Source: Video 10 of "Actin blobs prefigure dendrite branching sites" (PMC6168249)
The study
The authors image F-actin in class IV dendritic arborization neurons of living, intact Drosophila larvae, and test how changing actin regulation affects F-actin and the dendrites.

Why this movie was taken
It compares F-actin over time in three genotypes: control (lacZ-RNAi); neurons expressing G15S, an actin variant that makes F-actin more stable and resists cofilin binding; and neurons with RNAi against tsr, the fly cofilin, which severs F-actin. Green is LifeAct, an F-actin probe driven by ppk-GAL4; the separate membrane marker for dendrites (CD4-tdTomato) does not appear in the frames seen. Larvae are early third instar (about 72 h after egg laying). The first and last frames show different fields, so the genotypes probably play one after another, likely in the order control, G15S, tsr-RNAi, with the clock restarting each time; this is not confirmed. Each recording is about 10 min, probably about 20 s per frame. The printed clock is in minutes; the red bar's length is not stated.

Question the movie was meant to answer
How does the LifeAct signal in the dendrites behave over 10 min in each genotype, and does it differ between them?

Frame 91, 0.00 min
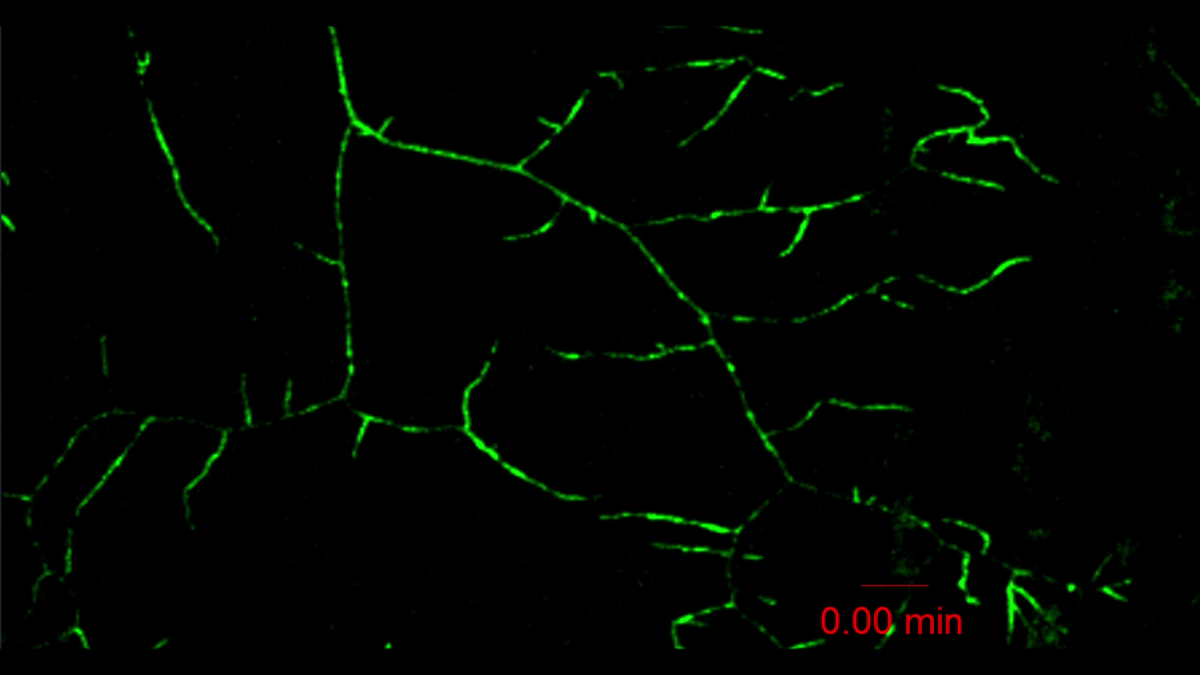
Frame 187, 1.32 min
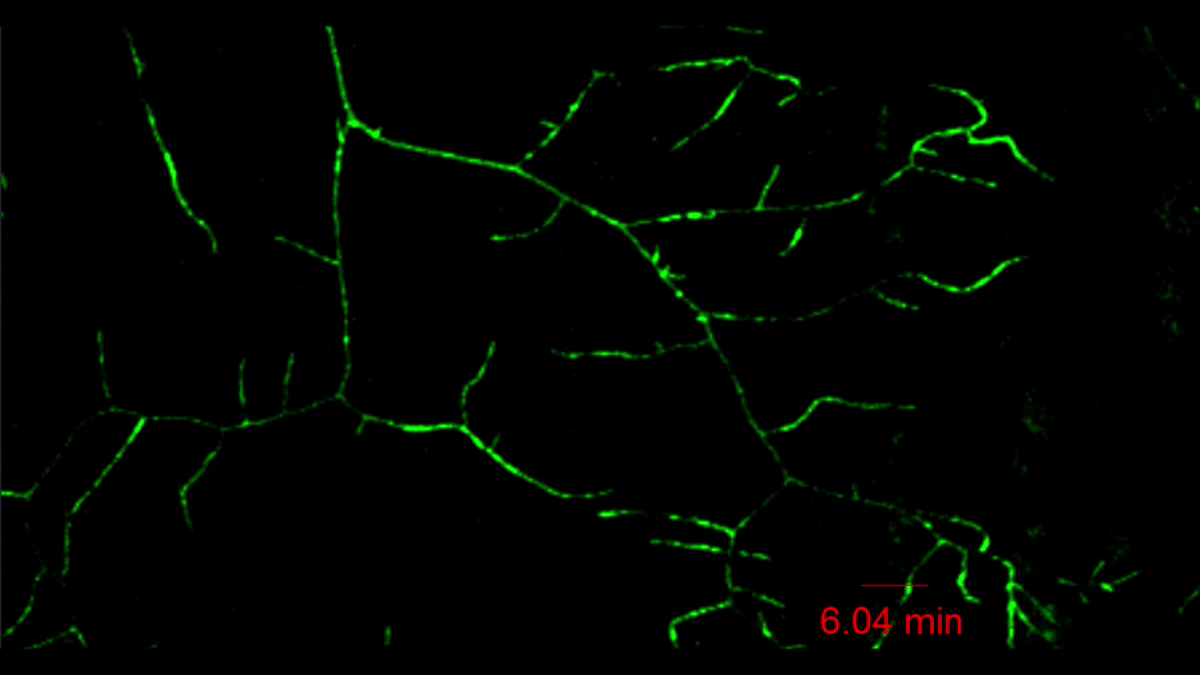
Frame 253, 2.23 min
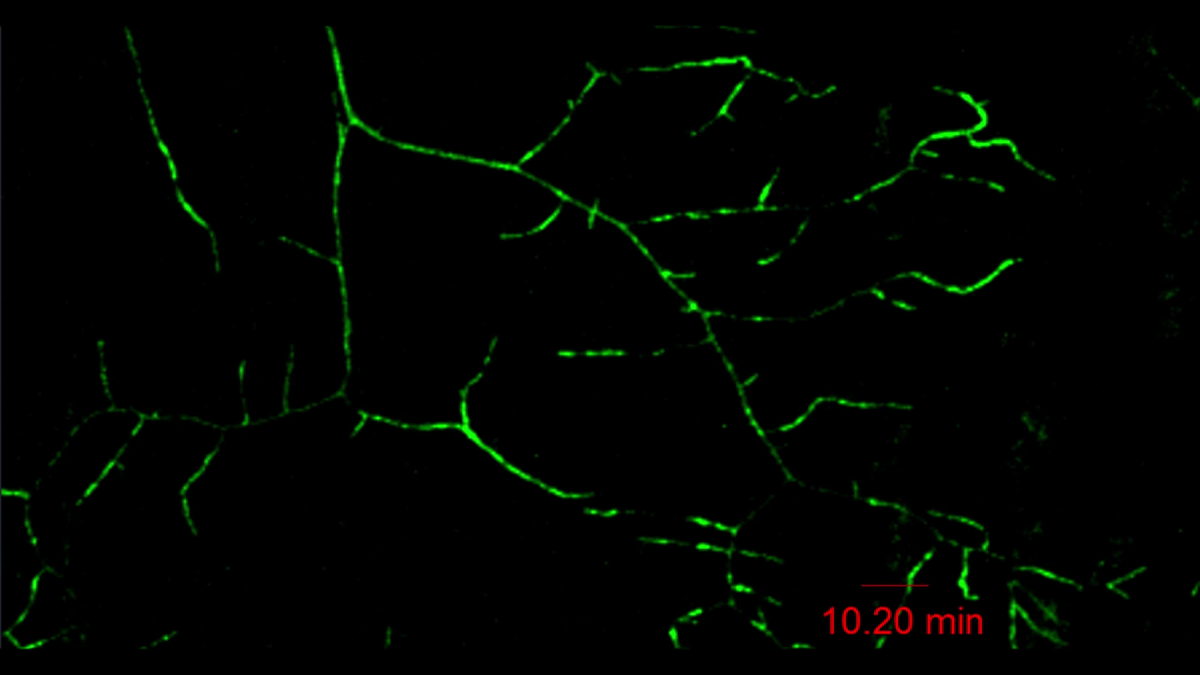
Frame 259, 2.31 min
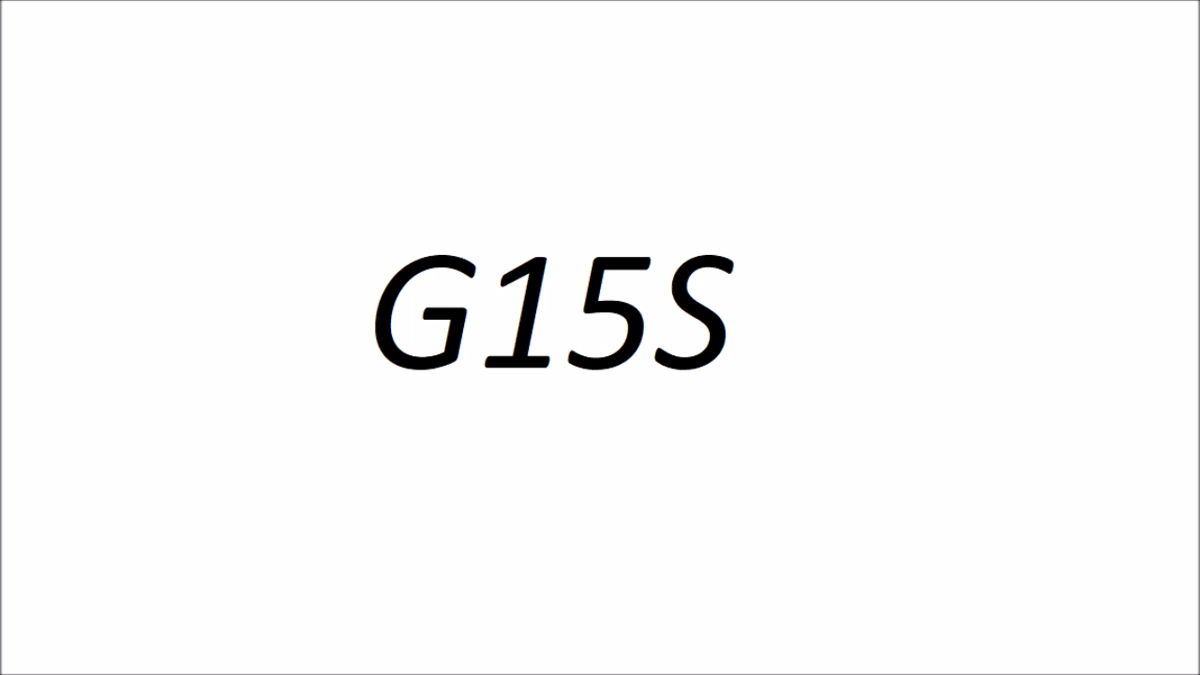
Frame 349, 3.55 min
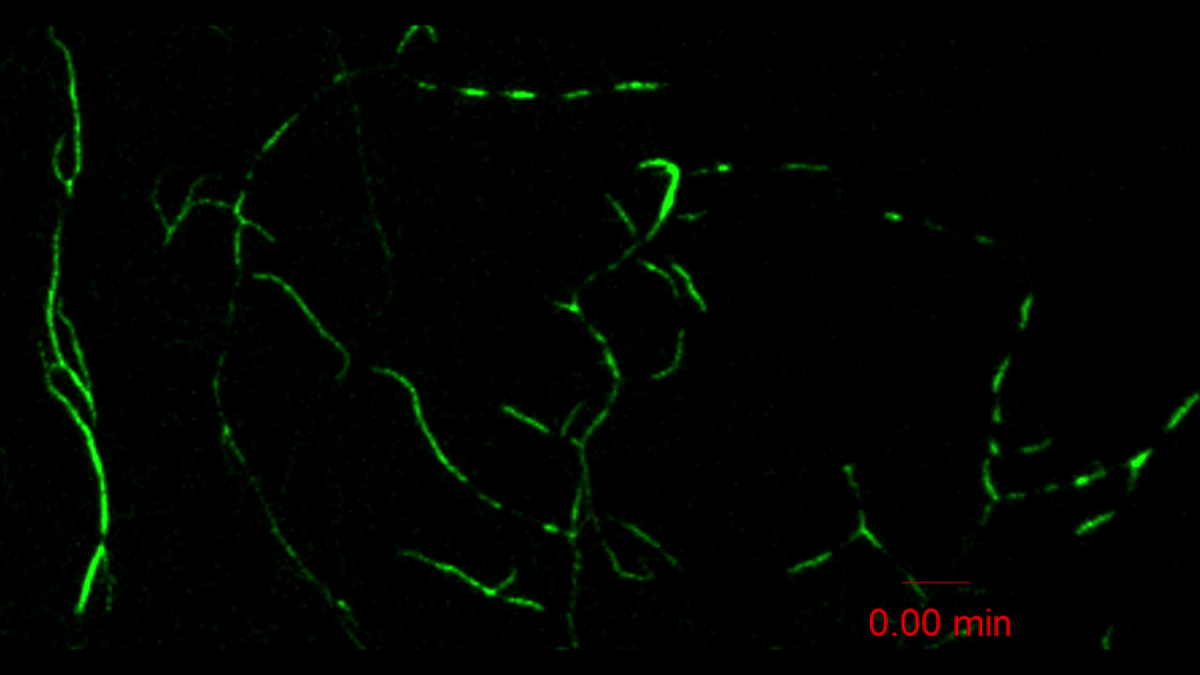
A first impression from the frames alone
An F-actin-rich domain seems to pass along a connecting branch and through a fork. Seen: the short twig is rich at the start and dims early. The connecting branch then becomes a thick, nearly continuous rich stretch for several minutes. Late in the recording it thins, while the fork and the branch beyond it become the rich part. The notes describe these as separate gains and losses; in sequence they look like one domain shifting outward through a branch point. Inference: either a self-propagating assembly zone with disassembly behind it, or a limited actin pool shared between neighbouring branches. Independent local turnover could give the same order by chance.

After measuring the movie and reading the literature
Actin brightens in place, not passing a fork
At one fork in one living fly sensory neuron, actin-rich patches on neighbouring branches brighten and fade in an order that looks like one patch moving outward through the fork, but measurement shows that the main patch grows and shrinks in place and was not seen to cross.

What could not be tested comes first: LifeAct alone cannot tell moving filaments from new assembly, and this is one fork in one control neuron. Photoconverted actin and the membrane channel would be needed.

The changes the first reader saw are real. Over 28 scans the short twig dims, the connecting branch triples and holds a plateau from about 3 to 7 min, and the fork and near upper daughter are rich at the end. Drift is small and the local total steady, so focus and bleaching do not explain them.

The claim that they are one domain travelling outward fails. The main patch shows no net movement: its centroid slope is -0.10 +/- 0.15 px per scan, while a synthetic domain moving at the published blob speed gives 1.94 with the same measure. Fork and daughters were rich before the connecting branch was; the upper daughter then emptied and refilled. The root of the connecting branch stays mostly dim, so nothing is seen to enter from the twig. When the fork refills, the stretch just before it is dim. A true crossing, in Video 3, makes one continuous ridge.

Some measurements go the other way. A weak crossing at 4-5.3 min is possible, and a late lane drifts toward the fork at about blob speed, though after the fork has become rich. My lag test across 25 forks lacked power on real blobs, so I make no claim about how often crossings happen.

The best reading is local gain and loss together with short two-way movement. Such change is ordinary here: 54% of small control blocks change at least 2.5-fold, against 5% and 12% in the G15S and tsr-RNAi sections, one neuron each. The source paper already reports moving, splitting blobs, one passing a branch point, and local accumulation, and contrasts dynamic control with static mutants in Fig. 3E-F. A later paper reports stationary and moving puncta in the same neurons.

The shared-pool idea keeps only a hint. Local sums are steadier than independent patches in the control (0.72) and not in the two cofilin-perturbed sections (1.04, 1.17), but the core of this region is not unusual (p = 0.21), arms of 25 forks show no fast opposition, and blobs moving between blocks would give the same result. It is a lead for several neurons, not a finding.

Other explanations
1) One domain passing twig -> connecting branch -> fork -> daughter: about 0.05. Against: 1 of 1 fork fails on points 1-5. For: the late lane and possible weak crossing.
2) Shared limited local pool: about 0.12. For: total of traced branches CV 0.035 against 0.072 in time-shifted surrogates (p = 0.007, region chosen after seeing it); local sums fluctuate 0.72 times the independent expectation in the control, 0.94 for random distant sets, 1.04 in G15S and 1.17 in tsr-RNAi. Against: the core subset is not unusual (p = 0.21); neighbour correlation is weak (about -0.04 to -0.11, 30-100 px) and slightly positive (+0.10) below 30 px; across 25 control forks the fast part of arm pairs shows no zero-lag opposition (mean r -0.01, 75 pairs); blobs stepping between blocks give the same sign. One neuron per genotype, overlapping windows.
3) Drift, focus, bleaching, display: about 0.03. Against: stable total, small drift, opposite changes on touching branches. Some saturation (2-72 px) flattens peaks.
4) Several small crossings in either direction rather than one domain: about 0.05; the lag test is too weak to exclude it.
Twig retraction instead of dimming cannot be separated without the membrane marker; affects the twig only.

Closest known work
Nearest: PMC6168249 (opened; source). Same neuron, probe and movie; reports moving blobs, one passing a branch point inward, and local accumulation. Differs: one compact blob, not a 16 um domain over four branches, which I do not confirm. PMC12516318 (opened at matching passages): in the same neurons LifeAct puncta arise in place or arrive as moving blobs, about half each in wild type; concerns new branch sites. PMC8534399 (review, opened at matching passages): actin patches before branching; no multi-branch domain seen. PMC4805541 and PMC5372798 (openings only): actin waves toward neurite tips in other, developing neurons. Left as new: nothing established.

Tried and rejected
Widest bright path through the fork: saturated, surrogates mostly score the same; not used. Lagged correlation at 25 control forks: 6 of 75 arm pairs pass a limit that about 4 would pass by chance, but its positive control is poor (within arm 3 of 75), so it says little about how often crossings occur. Added crossings pass the limit in 3 of 5 start times at low and 4 of 5 at the highest amplitude. The -0.91 pair was chosen after looking; block pairs below -0.9 are 0-0.35% by distance, so no p value is claimed. First arbor-wide compensation test (0.74, 1.95, 1.25) was confounded by global trends and redone. One registration script failed; red-bar reading failed.
Corrected from my first draft: the gap before the fork is not the dimmest of the record, and the centroid range is 54.5-63.1.

